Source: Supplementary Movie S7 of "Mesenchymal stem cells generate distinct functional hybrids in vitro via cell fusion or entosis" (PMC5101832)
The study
The authors mix mouse embryonic stem cells (ESCs) with mouse mesenchymal stem cells (MSCs), sort out cells positive for both labels, and study how the two cell types interact, separating cell fusion from cell-in-cell structures.

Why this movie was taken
It follows a sorted cell positive for both labels and negative for surface E-cadherin, the sort used to enrich for an ESC inside an MSC. ESCs carry H2B-mRFP (red) and MSCs carry H2B-eGFP (green); H2B is a histone, so the labels mark chromatin. Left panel: transmitted light (DIC) with the fluorescence overlaid; right panel: fluorescence alone. Live imaging at 37 °C and 5% CO2 on a gelatin-coated chamber. One frame every 6 min; the printed clock (hours:minutes) runs from 00:00 to 15:06. No drug treatment is stated. Scale not given.

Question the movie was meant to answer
What becomes of the red-labelled ESC and of the green-labelled MSC over the hours after sorting?

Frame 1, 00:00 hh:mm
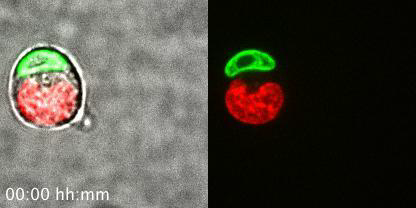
Two stem cells appear to share one outline here, and the question is whether the ESC sits alive inside the MSC or the two have fused. Each carries a histone H2B tag on its chromatin, so H2B-mRFP marks the ESC nucleus and H2B-eGFP the MSC nucleus. ESCs normally display E-cadherin, so a double-labelled body lacking it at the surface should have its ESC membrane hidden inside an MSC. In cell-in-cell structures generally, the inner cell sits in a vacuole and may be digested, escape or persist, whereas fused cells share cytoplasm, and newly made histones can then enter both nuclei.

Just after sorting, the pair is rounded and not yet spread on the gelatin, with one small bleb-like body at its edge. The MSC nucleus is squeezed into a crescent against the cell margin, as expected of a host displaced by its cargo; its H2B is concentrated at the rim and around dark interior spaces, perhaps nucleoli. The ESC nucleus is large and indented, with textured, uncondensed chromatin and no fragmentation, so it does not look apoptotic. The labels remain separate, which fits engulfment but does not exclude recent fusion, since I cannot clearly make out a membrane around the ESC.

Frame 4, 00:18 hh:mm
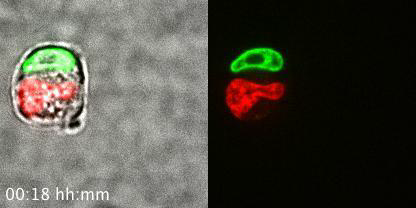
The ESC nucleus is being strongly deformed while the MSC nucleus beside it barely changes. Its indentation opens into a deep C within 12 minutes, and by 18 minutes the nucleus is a broad lobe with a narrow-necked arm. Granular cytoplasm, first lying between the nuclei, later fills the hollow and then the space beneath the arm, so moving cytoplasm is probably pressing on the nucleus. Actomyosin contraction could drive this, either in a living ESC squirming inside its host or in cytoplasm the two share. The protrusion at the margin also swells, thins and broadens again, and the outline becomes squarer, suggesting an active cortex.

ESC nuclei are known to be soft, with little lamin A/C, which could explain why only this one yields; some of the change may be rotation through the optical section. Its chromatin stays textured and unfragmented, so distortion alone is not evidence of death. The H2B labels remain separate, but 18 minutes is too short to exclude fusion.

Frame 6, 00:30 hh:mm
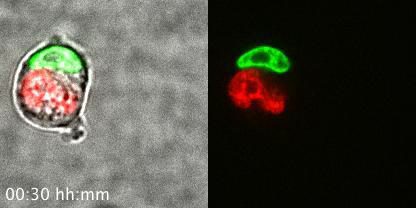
The ESC nucleus keeps changing shape, and its deformation looks reversible. By 24 minutes the thin neck is gone, leaving two broad lobes; by 30 minutes a new notch has opened on the underside and the second lobe bends away from the MSC nucleus. A soft nucleus pushed by shifting cytoplasm would do this, though the blurred second lobe suggests that part of the change is tilting through the optical section. The dark space ringed by H2B-mRFP could be a nucleolus or a fold filled with cytoplasm.

The main ESC lobe has moved up against the MSC nucleus, squeezing out the granular cytoplasm on that side. The MSC nucleus tilts and curves over it but keeps its crescent form, as a stiffer nucleus would. A faint arc beside the ESC nucleus might be the inner cell's boundary, but I cannot trace it around. Meanwhile the squarish body rounds up and its bleb projects further on a narrow neck, so the cortex is probably still contracting. The labels stay separate despite this close contact, leaving engulfment and fusion both open.

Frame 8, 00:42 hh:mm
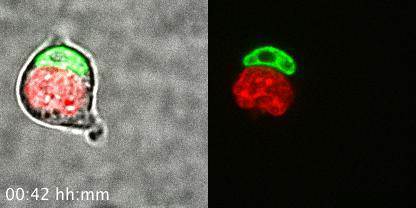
The ESC nucleus recovers a broad, rounded form, so its deformation is not a progressive collapse. Within six minutes H2B-mRFP fills the space between its two lobes, and by 42 minutes only a notch facing the granular cytoplasm remains. Because faint, blurred label already lay in that space at 30 minutes, the earlier split into lobes was probably partly nucleus lying outside the optical section. The chromatin stays textured, with a few brighter spots that may be chromocentres, and shows no fragmentation.

The ESC nucleus now presses along most of the MSC nucleus, whose concave face matches its curve, while vesicle-rich cytoplasm is pushed to the opposite side. The thin gap between the nuclei could hold the membranes of an engulfed ESC or just shared cytoplasm, so it does not settle the question, and the labels remain separate.

The body meanwhile tapers toward its bleb and at the opposite end, perhaps through cortical contraction or early attachment; it has not spread.

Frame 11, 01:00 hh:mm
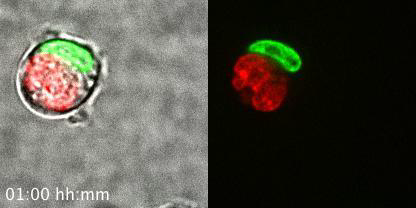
The ESC nucleus rounds up and then indents again, so it is under changing, reversible load rather than settling into one shape. The notch fills in gradually until, at 54 minutes, the nucleus is almost round; six minutes later a deep cleft is back, with faint H2B-mRFP inside it, so part of the nucleus probably lies outside the optical section. Its chromatin keeps the same texture and bright spots, with no condensation or fragmentation.

In that last step both nuclei and the remaining bleb turn the same way, which suggests that the whole unattached body rolls a little. The ESC nucleus also pulls away from one end of the MSC crescent, and granular cytoplasm occupies the gap, so the two nuclei are not rigidly joined.

The body becomes spherical and its stalked bleb shrinks, so the earlier taper was probably transient cortical contraction, not attachment. The labels remain separate, and engulfment and fusion stay unresolved.

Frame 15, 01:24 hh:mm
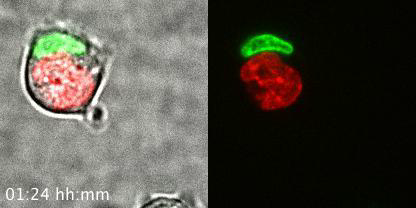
The MSC nucleus now shifts over the ESC nucleus while the ESC cleft keeps roughly its orientation, so this is relative movement of the two nuclei and not just rolling of the whole body. The MSC crescent turns gradually, then bends further and narrows at one end by 84 minutes, so it also yields to load; it is stiffer than the ESC nucleus but not rigid.

The ESC nucleus broadens on the side away from its cleft, where blurred H2B-mRFP becomes a sharp rim. That probably combines unfolding with tilting into the optical section. The cleft persists, and the chromatin remains textured and unfragmented.

The outer cortex becomes active again: fringes grow over the MSC nucleus, and in the last six minutes the round body draws out a corner while its bleb swells into a sphere. This could be ruffling or early attachment, but an earlier taper reversed. The labels remain separate, and no inner membrane can be traced.

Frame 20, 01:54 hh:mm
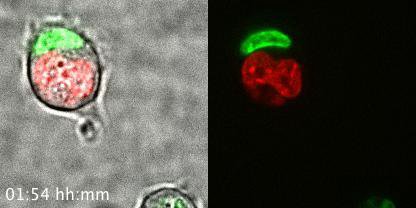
The ESC nucleus goes through another cycle of relaxing and folding, so the load on it still comes and goes. The old cleft closes within six minutes and the nucleus stays nearly round until about 01:42. New indentations then deepen quickly, and by 01:54 it has two lobes joined by a waist. One notch faces the MSC nucleus, where granular cytoplasm has widened the gap; opposite it, H2B-mRFP is only dim, so part of the nucleus probably lies outside the optical section. The chromatin stays textured and unfragmented, arguing against apoptosis so far.

The MSC nucleus loses its sharp bend but remains a crescent, tilting only slightly. At the surface, the corner retracts by 01:42, favouring transient ruffling over attachment. Fringes persist over the MSC nucleus, and the bleb moves outward on a lengthening stalk, briefly broad at its base, while the body becomes oval.

Neither nucleus visibly gains the other's label, leaving engulfment and fusion unresolved. A separate cell with faint H2B-eGFP, presumably MSC-derived, moves into view.

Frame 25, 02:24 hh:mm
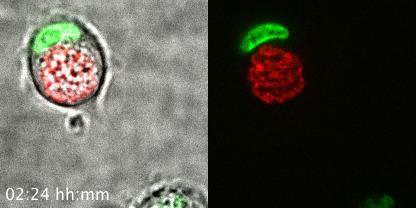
The ESC nucleus changes state here: its chromatin reorganises, beyond the repeated folding seen so far. Until 02:12 the cycle continues, as the nucleus nearly rounds up and then opens a central hollow again. By 02:18 it is round and H2B-mRFP has gathered into coarse clumps; six minutes later these form strands separated by dark gaps, with a scalloped edge. Transmitted light also turns coarsely granular, supporting a real change in chromatin. The nucleus becomes slightly smaller and draws away from the cortex, leaving a rim of cytoplasm.

Threads without collapse into dense balls look most like prophase, but early death-related condensation is possible; a metaphase plate or chromatin fragments would decide. The MSC nucleus remains a smooth, uncondensed crescent. In fused cells, mitotic factors in shared cytoplasm commonly force the partner nucleus to condense too, so if this is prophase, the asymmetry mildly favours a separate, engulfed ESC. The labels stay separate.

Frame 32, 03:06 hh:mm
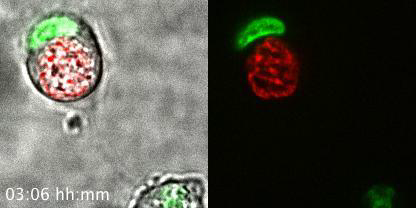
The ESC nucleus locks into its clumped state instead of moving on through mitosis, so the prophase reading from 02:24 now looks less likely than damage or early death. H2B-mRFP finishes coarsening into strands and clumps around dark gaps by about 02:36, and from then on the same strands and gaps stay in place. The folding cycle and the shuffling of granules inside the ESC stop at the same time. No metaphase plate forms; mouse ESCs usually pass through prophase faster than this. Loss of ATP is my best guess, because it would both compact chromatin and halt actomyosin. In heart-derived cells, oxygen and nutrient deprivation depletes ATP and gives dense chromatin around large voids, reversibly (PMC4635527). The nucleus has shrunk only slightly and has not fragmented, so this is not classic apoptosis.

The MSC nucleus remains a smooth crescent, tilting only slightly with the body. One nucleus failing beside an apparently healthy one would fit separate compartments, but the argument from mitotic factors in the last note loses force. The labels remain separate. The body is still rounded, though a thin edge now runs from one flank down to the bleb, perhaps a first lamella, while the neighbouring cell extends a ruffling edge.

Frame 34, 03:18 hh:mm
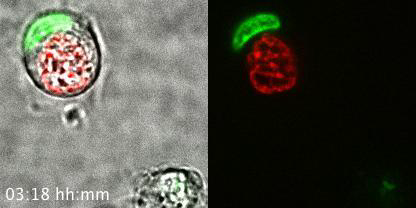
The ESC nucleus holds its abnormal clumped state for another 12 minutes, which adds to the case for a damaged or dying nucleus over one advancing through mitosis. The H2B-mRFP strands and the largest dark gaps keep their relative positions; by 03:18 the gaps on the side away from the MSC nucleus look wider and more sharply bounded, with label along the nuclear edge and on thin strands between them. Chromatin may be retracting onto the nuclear periphery, though a small focus shift could also sharpen this. The nucleus narrows slightly toward the MSC nucleus but neither collapses nor fragments, so I still cannot call the ESC dead.

Fine curved lines appear beside the ESC nucleus at 03:18, perhaps an inner membrane or vacuole edge, but I cannot follow them around it. The MSC crescent stays smooth, and the labels stay separate.

The neighbouring cell loses its ruffled edge and most of its H2B-eGFP signal within six minutes, probably because it rounds or shifts, carrying its nucleus out of the optical section.

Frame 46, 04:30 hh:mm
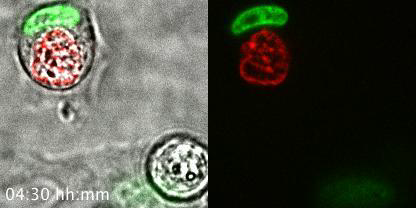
The ESC nucleus remains locked in its clumped state, now more than two hours after its chromatin changed, which makes ordinary prophase very unlikely. H2B-mRFP keeps the same strands and gaps, and the part away from the MSC nucleus becomes a label-poor area enclosed by a continuous rim, perhaps chromatin retracted to the nuclear edge or a fixed fold. The nucleus narrows slightly, and a shallow notch reappears in its side by 04:30, but without the earlier rapid folding. This fits an arrested or dying ESC, although there is still no fragmentation or clear digestion.

The MSC nucleus remains a smooth crescent, tilting slowly over the ESC as the shared body becomes more oval. The labels stay separate, with no inner membrane traceable. Thin edges flank the base of the pair on both sides by about 03:30, before any flat cell is near, so the MSC host has probably begun to put out a narrow lamella beneath its still rounded body.

A broad, faint H2B-eGFP nucleus enters nearby from 03:42, amid thin sheet-like edges, probably a flattened MSC. The granular neighbour rounds into a smooth sphere beside it by 04:24.

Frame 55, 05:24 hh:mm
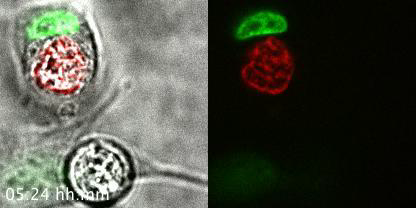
The MSC host now appears to be attaching and spreading further. The sharp outline beneath the ESC nucleus softens from about 04:48, and by 05:24 a thin skirt of cytoplasm surrounds the rounded centre and reaches past the small bleb-like body. The thin edges along its flanks have been there for two hours and are probably its own, but the MSC neighbour's advancing sheet meets the skirt beyond the bleb and could account for much of its width. The MSC nucleus shortens and thickens slightly, as if pressed less, with smooth, uncondensed chromatin.

The ESC nucleus does not share in this recovery: its H2B-mRFP strands and label-poor, rimmed lobe persist, with only slow changes in outline. A spreading host around a nucleus locked for three hours fits a failing ESC inside a healthy MSC, but the labels' separation still does not exclude fusion.

Nearby, the faint H2B-eGFP nucleus travels together with the rounded cell, which shows almost no label in this optical section, while a tail narrows behind them. This is probably a migrating MSC carrying an attached cell.

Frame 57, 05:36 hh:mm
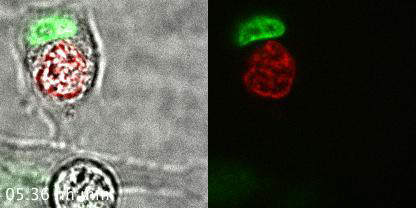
The MSC neighbour appears to disengage from the pair. By 05:30 thin edges from both sides meet just beyond the bleb-like body. Six minutes later the oblique edge is gone, the neighbour ends in a taut, nearly straight margin, and only one curved process still runs from the pair toward it. Contractile retraction after contact would explain this, though the pair could have withdrawn some of its own lamella too. The outer part of the wide skirt was therefore probably the neighbour's sheet, while the thin edges that still flank the pair belong to the host and fit limited attachment. The bleb-like body looks smaller and fainter beneath the ESC, perhaps partly out of focus.

The ESC nucleus becomes smoother and more oval as its side notch fills and its rimmed lobe grows less distinct, perhaps by slight rotation. Its H2B-mRFP strands remain, without fragmentation, so there is no clear recovery or breakdown. The MSC nucleus only tilts, and the labels stay separate.

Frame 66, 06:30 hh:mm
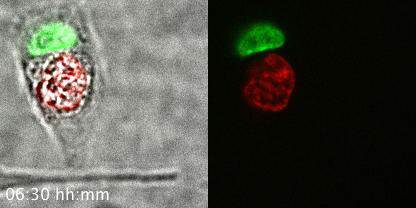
The MSC host keeps spreading after its neighbour has withdrawn, so the attachment is its own. Its curved process straightens by 05:54 and lengthens. By 06:30 it runs continuously into one flank of the body, and faint granular cytoplasm lies beside it, so it is probably the taut edge of a tapering lamella and not a thin process. The dark outline around the body softens as the rounded centre flattens. The tip advances ahead of the nuclei, and both nuclei shift gradually the same way, perhaps drawn by traction on the gelatin, although stage drift could add to this.

The MSC nucleus thickens from a crescent to a half-dome with more even H2B-eGFP, as if less squeezed, though a small focus change could contribute. The ESC nucleus keeps its clumped H2B-mRFP, neither shrinking nor fragmenting. Vesicles gather beside it, but no enclosing vacuole is traceable, and the labels stay separate.

The neighbour departs with its rounded companion, drawing out a narrow trailing tail, as in migrating MSCs.

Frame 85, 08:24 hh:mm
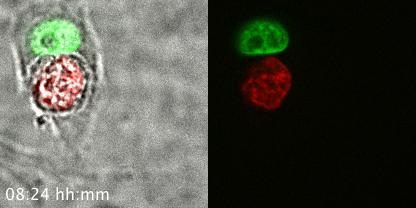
The MSC host flattens around a compact, rounded ESC, and the boundary I could not trace before becomes visible. By 07:48 a curved line runs around much of the ESC nucleus, passing between it and the MSC nucleus, and by 08:24 it is nearly continuous. It encloses a narrow granular rim, so some of the granular cytoplasm I treated as host or shared was probably the ESC's own. This favours a separate ESC in a vacuole over fusion, although an ESC lying on top of the MSC could look similar.

The MSC nucleus rounds from a half-dome into a broad oval, about a third larger in this plane and flat only where it faces the ESC, and a round H2B-poor space, probably a nucleolus, is clear. Two taut MSC flanks now frame the ESC and converge toward the tapered end, as in a spread cell.

The ESC nucleus begins to shrink, losing about 15% of its area in this plane, and its clumps turn slightly blurrier, without fragmentation. The bleb-like body, now sitting on the MSC's taut flank beside the ESC, becomes distinct from about 07:12; it is probably the one the pair has carried since the start. The labels stay separate.

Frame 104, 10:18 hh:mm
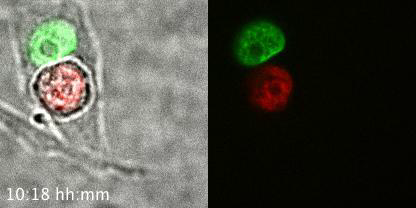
The ESC is becoming a compact, sharply bounded body while its MSC host keeps spreading. The ESC's boundary strengthens gradually from about 08:40 into a continuous bright rim with a dark band inside. This marks a steep refractive step, as expected of a shrunken cell in a vacuole, and strengthens the case against full fusion, though an ESC perched on the MSC could also look like this.

The ESC nucleus shrinks by a further fifth in this plane, to about two-thirds of its area at 06:30, and its H2B-mRFP loses the coarse strands, leaving a blurrier field around one dark central hole, perhaps a nucleolus. Shrinkage inside a hardened outline fits slow death better than recovery, but some smoothing could come from the nucleus leaving focus. It has not fragmented.

The MSC nucleus rounds and tilts, flattened only where the ESC presses on it, with its nucleolus-like space intact. One MSC flank straightens and lengthens until it nearly meets a neighbour's process reaching past the tapered end. The dark body stays at the same place on the ESC's edge, so freely drifting debris is unlikely. The labels remain separate.

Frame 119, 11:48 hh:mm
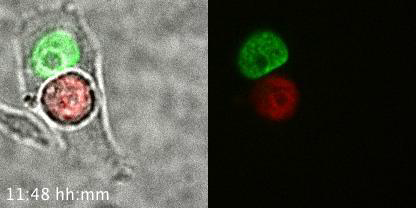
The engulfed ESC rounds into a smooth, inert-looking ball while its MSC host remains spread around it. The ESC's angular outline becomes almost circular by 11:48, as expected if it no longer pulls on its surroundings. H2B-mRFP loses more of its texture, leaving a diffuse nucleus around the same dark hole; its shrinkage has stopped, and by 11:48 the labelled area is slightly larger again, an early sign that label is spreading. Failing chromatin organisation fits slow death, although defocus could add blur. No H2B-mRFP specks appear in the MSC cytoplasm, so late digestion is not evident; retained red label alone would not exclude it.

The two nuclei shift together toward the tapered end, the MSC nucleus still flat against the ESC, so the cells are mechanically coupled. This fits cargo inside a moving host, but an adherent ESC would travel similarly, and stage drift could add to the shift. The labels stay separate.

The neighbour's process lies against the MSC tip until about 11:18, starts separating by 11:36, then retracts quickly, leaving the tip ruffled. The dark body now slides around the ESC's edge and becomes lobed, so its hold there is loose; debris remains possible.

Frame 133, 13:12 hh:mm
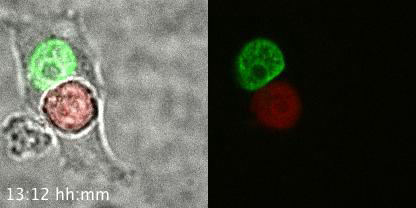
The engulfed ESC appears to be losing its nuclear organisation, which makes slow death its most likely fate. H2B-mRFP spreads outward gradually, its dark central hole all but disappears, and by 13:12 a nearly even haze fills almost the whole ESC body. The labelled area grows by about a sixth and its brightness falls by a similar fraction, while the summed signal drops by only about 5%, so the label is mainly being diluted over a larger volume, with little loss or bleaching. The nuclear envelope has probably failed, letting histone, degraded chromatin or freed mRFP reach the ESC cytoplasm. Simple defocus is less likely because the MSC chromatin stays sharp. The haze stops at the ESC's rim, which further supports a separate compartment over fusion. Granules inside the ESC barely move, as in an inert cell.

The MSC nucleus keeps its nucleolus-like space and reticular chromatin, and the host stays spread after a small early shift with its cargo. The dark body breaks into faint granules, favouring debris. From about 12:18 the unlabelled neighbour changes from a spindle into a rounded, vacuolated mass, perhaps through detachment or death.

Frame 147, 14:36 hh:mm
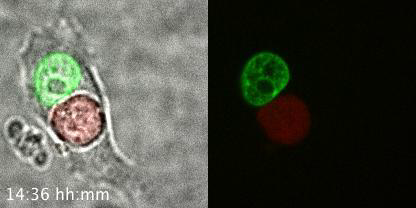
The ESC has lost its nuclear compartment while its MSC host stays active. The last trace of the ESC's dark nuclear hole is gone by about 13:42; after that, dim H2B-mRFP forms an even field reaching the ESC's rim, still without fragments. This supports envelope failure and non-apoptotic death. The label dims further, partly as it spreads out and partly as the summed signal drops by about a tenth, through bleaching or slow degradation. The ESC keeps its size, its granules keep their arrangement and no H2B-mRFP specks appear in the MSC cytoplasm, so host digestion is not evident.

The label still stops at the ESC's edge, and the MSC nucleus gains none of it, which again argues against fusion. That nucleus rounds slightly, with sharp chromatin and a clear nucleolus-like space. Mostly after 13:54, both nuclei shift together toward the ESC side as the opposite MSC margin draws in and ruffles. The host is probably migrating with its cargo, its flanks lying close against the ESC.

The vacuolated neighbour shrinks, then draws out into a chain of rounded lobes, making apoptotic blebbing more likely than detachment alone.

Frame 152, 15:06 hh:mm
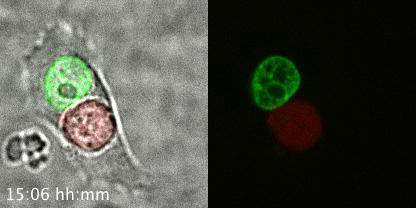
The movie ends with a living MSC still carrying an ESC that is probably dead but intact. The ESC keeps its size, its sharp rim and much the same arrangement of granules, and dim H2B-mRFP still fills it evenly up to that rim. The vacuole contents are therefore not visibly being digested, and the ESC neither escapes nor divides. The MSC nucleus still gains no H2B-mRFP, keeps its sharp chromatin and nucleolus-like space, and moves in small steps together with the ESC. Ruffles persist at the MSC's margin and its flank stays taut, so the host is probably still migrating. After 15 hours, cell-in-cell with non-apoptotic death of the ESC is the best reading over fusion, although this view cannot prove full enclosure.

The neighbour's rounded lobes rearrange every six minutes, from a chain into changing clusters. This looks like vigorous blebbing of connected lobes without breakup; apoptosis remains likely.

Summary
A mouse MSC appears to carry an ESC, with H2B-eGFP and H2B-mRFP marking their chromatin. At 00:00 the pair is rounded, and the MSC nucleus is pressed into a crescent beside a large, soft ESC nucleus. Until about 02:12 the ESC nucleus folds and relaxes repeatedly, probably under shifting cytoplasmic or cortical forces. From 02:18 its chromatin clumps, and by about 02:36 folding and granule movement inside the ESC have stopped, without a metaphase plate or fragmentation; it still holds this state at 04:30. The MSC meanwhile puts out thin edges by about 03:30, spreads clearly by 06:30 and later moves with the ESC. Its nucleus opens into a broad oval by 08:24, when a boundary becomes visible around the ESC. The ESC nucleus shrinks by about a third between 06:30 and 10:18 as that boundary sharpens, and the ESC is nearly circular by 11:48. H2B-mRFP then loses its nuclear pattern, filling the ESC body by about 13:12 and dimming to 15:06. The ESC probably dies slowly, while the MSC stays active and neither cell divides.

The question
The movie answers partly. The MSC's fate is clear: it survives, spreads and keeps an intact, H2B-eGFP-labelled nucleus (04:30, 08:24, 15:06). The ESC neither escapes nor divides, and it most likely dies without classic apoptotic fragmentation: its chromatin clumps and freezes between 02:18 and 02:36, and its label spreads evenly and fades by 15:06. No death marker confirms this. Its rim at 08:24 and 15:06, with H2B-mRFP confined inside, favours cell-in-cell over fusion. Red signal over the MSC nucleus stays below a tenth of that in the ESC nucleus and does not build up, whereas the same study's fused cells show each label in both nuclei. A single optical plane without a membrane marker cannot prove full enclosure, and one pair cannot show how common this fate is.

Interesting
1. ESC chromatin clumps within about 12 minutes (02:12–02:24), and all movement inside the ESC stops by about 02:36. Energy failure could do both: in heart-derived cells, oxygen and nutrient loss depletes ATP and compacts chromatin around large voids (PMC4635527). Stalled mitosis is less likely. Confidence is high that the two changes coincide, low on cause. ATP and caspase reporters, a viability dye and phospho-histone H3 staining would separate these.

2. The MSC nucleus changes from crescent to oval as its host spreads, suggesting that its squeezing is reversible. I am confident of the shape change, but not whether spreading, ESC shrinkage or both relieve the load; its rounding begins before the ESC nucleus shrinks again after 06:30. Comparing hosts kept round on small adhesive patterns with spreading hosts, while measuring ESC volume in 3D, would test this.

3. H2B-mRFP spreads to the ESC rim between 11:48 and 13:12 with only about 5% loss of summed signal, so it is redistributed, not destroyed. Envelope rupture is likely, digestion uncertain: some red fluorescent proteins are cleaved from their fusion partners in lysosomes and accumulate there (PMC10085801), so retained label does not exclude digestion. No red specks reach the MSC cytoplasm, unlike in the study's movie of late degradation. Lamin B1 and nuclear-import reporters in ESCs, with LC3, LAMP1 and a pH sensor, would show rupture and vacuole maturation.

